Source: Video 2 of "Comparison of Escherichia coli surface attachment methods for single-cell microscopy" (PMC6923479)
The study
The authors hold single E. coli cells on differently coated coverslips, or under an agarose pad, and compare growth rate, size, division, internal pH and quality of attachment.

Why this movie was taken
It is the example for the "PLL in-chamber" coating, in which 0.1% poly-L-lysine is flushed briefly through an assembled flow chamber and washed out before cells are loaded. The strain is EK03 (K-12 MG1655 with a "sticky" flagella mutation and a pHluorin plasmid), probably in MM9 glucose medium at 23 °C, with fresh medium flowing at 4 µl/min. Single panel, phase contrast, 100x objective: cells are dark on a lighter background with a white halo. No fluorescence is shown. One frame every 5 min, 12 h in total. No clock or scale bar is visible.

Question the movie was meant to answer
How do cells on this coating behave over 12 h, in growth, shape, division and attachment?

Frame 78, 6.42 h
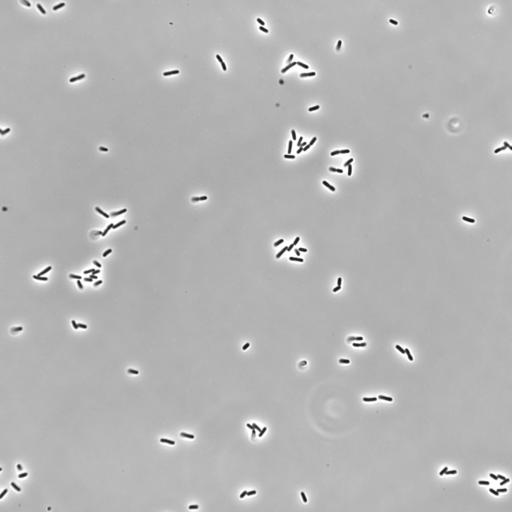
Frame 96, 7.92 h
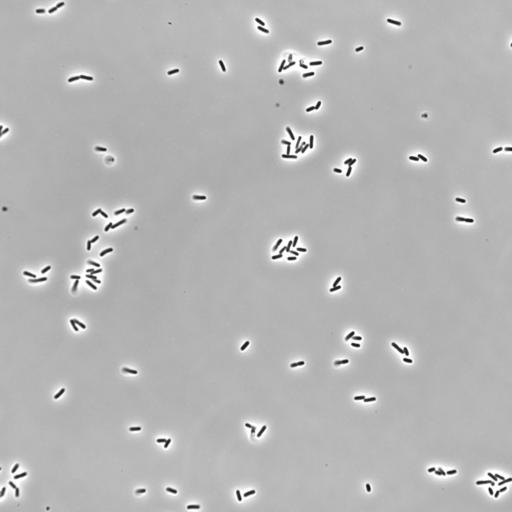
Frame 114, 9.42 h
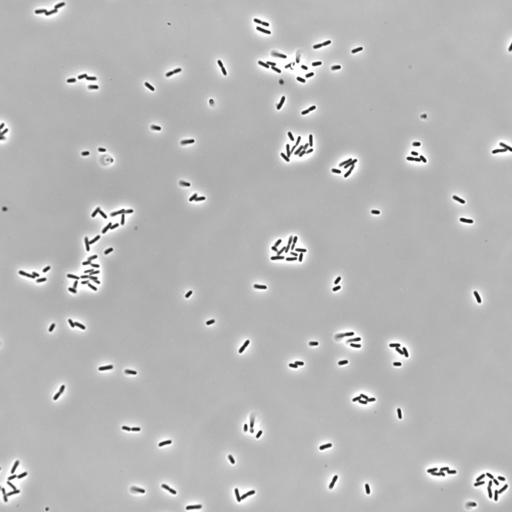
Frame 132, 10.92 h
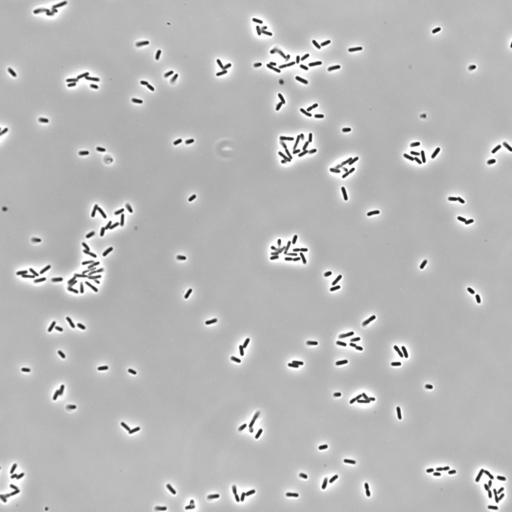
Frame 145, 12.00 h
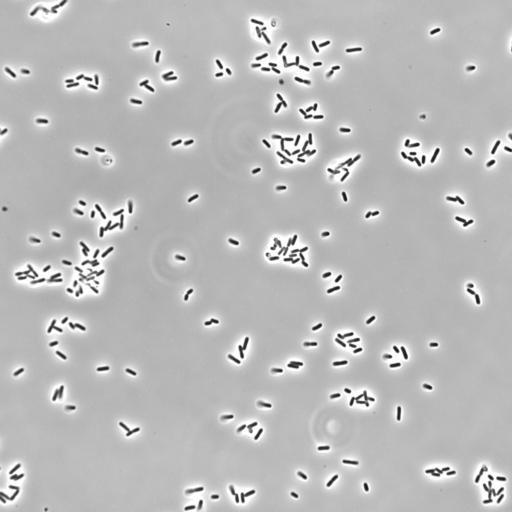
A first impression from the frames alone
Pole-anchored upright cells may run full growth cycles and shed their free daughter into the flow. Seen: one body stays upright next to a small rod from about 7.17 h to 12.00 h and never lies flat. Its out-of-focus ring widens until 9.42 h, when inner spots show. It is abruptly smaller and darker at 9.58 h, then widens again to a spotted ring by 11.25-12.00 h. The pole-held cell in the left group also enlarges its blurred lobe from 3.42 to 4.92 h, is smaller at 5.08 h, and enlarges again by 6.83 h. Inference: in phase contrast, the blur of a standing rod grows with the height of its free end, so the sawtooth may be elongation followed by division and loss of the free half. The first reset comes at least 2.3 h after arrival, close to the doubling times measured here. If so, each such cell releases newborns unseen while its visible count stays at one. That is a natural 'baby machine' that could help explain the short late arrivals. A change of tilt, or a non-cell particle wobbling in focus, is the main alternative. The 5.08 h reset coincides with a field-wide disturbance and is weaker evidence.

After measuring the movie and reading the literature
Some upright bacteria grow and shed one daughter
Some E. coli stuck to glass by one end stand up, grow for roughly one and a half to five hours, then abruptly shrink and start again, and in 3 of 22 such resets I viewed a second small cell appears right beside the parent, as expected if half of it was shed.

First the gaps. No daughter is seen leaving body A or any other upright body in the main movie (0 of 5 resets), ring area was not calibrated to height, and the idea that shed newborns supply the late arrivals was not tested.

A rod held to glass by one pole can stand with its other end in the medium. In phase contrast it appears as a dark spot or stub with a blurred lobe or ring. The first reader saw one such ring widen, shrink suddenly and widen again, and proposed growth, division and loss of the free daughter.

The pattern is there. Body A's ring rises steadily from frame 86, falls from 418 to 299 px in one frame at frame 115, and climbs again. The pole-held cell B does the same around frame 61; the suspected field disturbance was not found. Three more bodies reset at frames 41, 48 and 61, one with weak ramps. Other lobed bodies lie down as rods and keep growing, so such bodies are cells.

The explanation rests on other movies. In MOESM4, rings ramp and reset, some twice. A second small cell clearly appears beside the reset body in 3 of 22 viewed resets across three movies, frames 98, 130 and 145, all in MOESM4; two more are less clear. In MOESM1 one tilted rod visibly lengthens and shortens over two cycles. In the unselected scan drops outnumber rises 12 to 3 in MOESM4 (30 bodies) and 13 to 1 in MOESM1 (22 bodies, at least one a wobbler). MOESM2 goes the other way (1 to 2), MOESM6 is weak (3 to 1), the main movie gives only 1 to 0 because its cases touch neighbours or edges, and the gel pad has too few bodies to test.

Six of 7 intervals between resets fall within the range of flat-cell cycles; one, 275 min, does not. Tilt alone fits the ramps and the captured cells poorly, but for A it is not excluded. One MOESM4 reset coincides with a focus jump.

The source paper says a daughter often detaches in flow and that cells tilt; its viewed figures concern flat cells. PMC11263347 already ties division in flow to one-sided attachment and counts detaching newborns, and the baby machine is classic. What remains is a label-free view of repeated cycles in some standing cells: a new case of familiar biology. The coating is uncertain: the file is MOESM3, possibly "PLL rinsed".

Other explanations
Change of tilt alone (5% for the class, 8% for A): wobbling is real; MOESM1 (248,198) jumps orientation from frame to frame and contributes a counted drop. Against it: slow directional ramps, fixed anchor, and a second cell in 3 of 22 resets.
Focus or stage disturbance (1%): most resets fall at ordinary shift and changed-pixel values. Exceptions: MOESM4 frame 37 coincides with a sharpness jump (+0.107 against step sd 0.030) and a 94th-percentile shift; frames 90 and 135 have shift at the 82nd-84th percentile and changed-pixel fraction at the 83rd-88th, main frame 41 changed-pixel fraction at the 83rd.
Non-cell particle (below 1% for the class, 2% for A): the known speck at (427,115) shows no such cycle; its area only falls, 206 to 145 px.
Two attached cells, the upper leaving without recent division (2%): not excluded for A.
Chance landing of an unrelated cell at the moment of a reset: could explain single captures, not tested; unlikely for three.

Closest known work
PMC11263347 (opened, keyword passages), nearest outside paper: under flow, dividing E. coli are asymmetrically attached, non-dividing ones held by both poles, and newly formed cells that detach are counted. Same link of one-sided attachment, division and daughter loss. Left as new: following single standing cells through repeated cycles by phase-contrast ring size, with a few daughters caught beside the mother.
PMC6923479 (source, opened in part): daughters often detach in flow. Left as new: upright cells and repeated cycles.
PMC4373376 (abstract only, not opened): the baby machine; surface-held E. coli releasing newborns in bulk is established knowledge.
PMC2818839 (not opened): daughter arrangement on gels; distant.

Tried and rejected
Loose scan swamped by specks and edge objects (main 11 drops/8 rises, MOESM4 27/16, MOESM1 24/14, gel pad 37/43); tightened in a check. Against the reading: main 1 drop in 14 bodies, MOESM2 1 drop/2 rises; E ramps not significant, I first ramp rho 0.33; one 275 min interval and MOESM4 (370,74) with no reset seen for more than 250 min (strip ended at frame 88); frame 37 reset coincides with a sharpness jump; one threshold rise at (370,74) frame 53; MOESM1 drops include a wobbler. Darkness is noisy for tilted cells and not used. Not run: height calibration, chance rate of neighbouring arrivals, formal comparison of intervals with flat cells, origin of late arrivals, fraction of upright cells that complete a cycle.

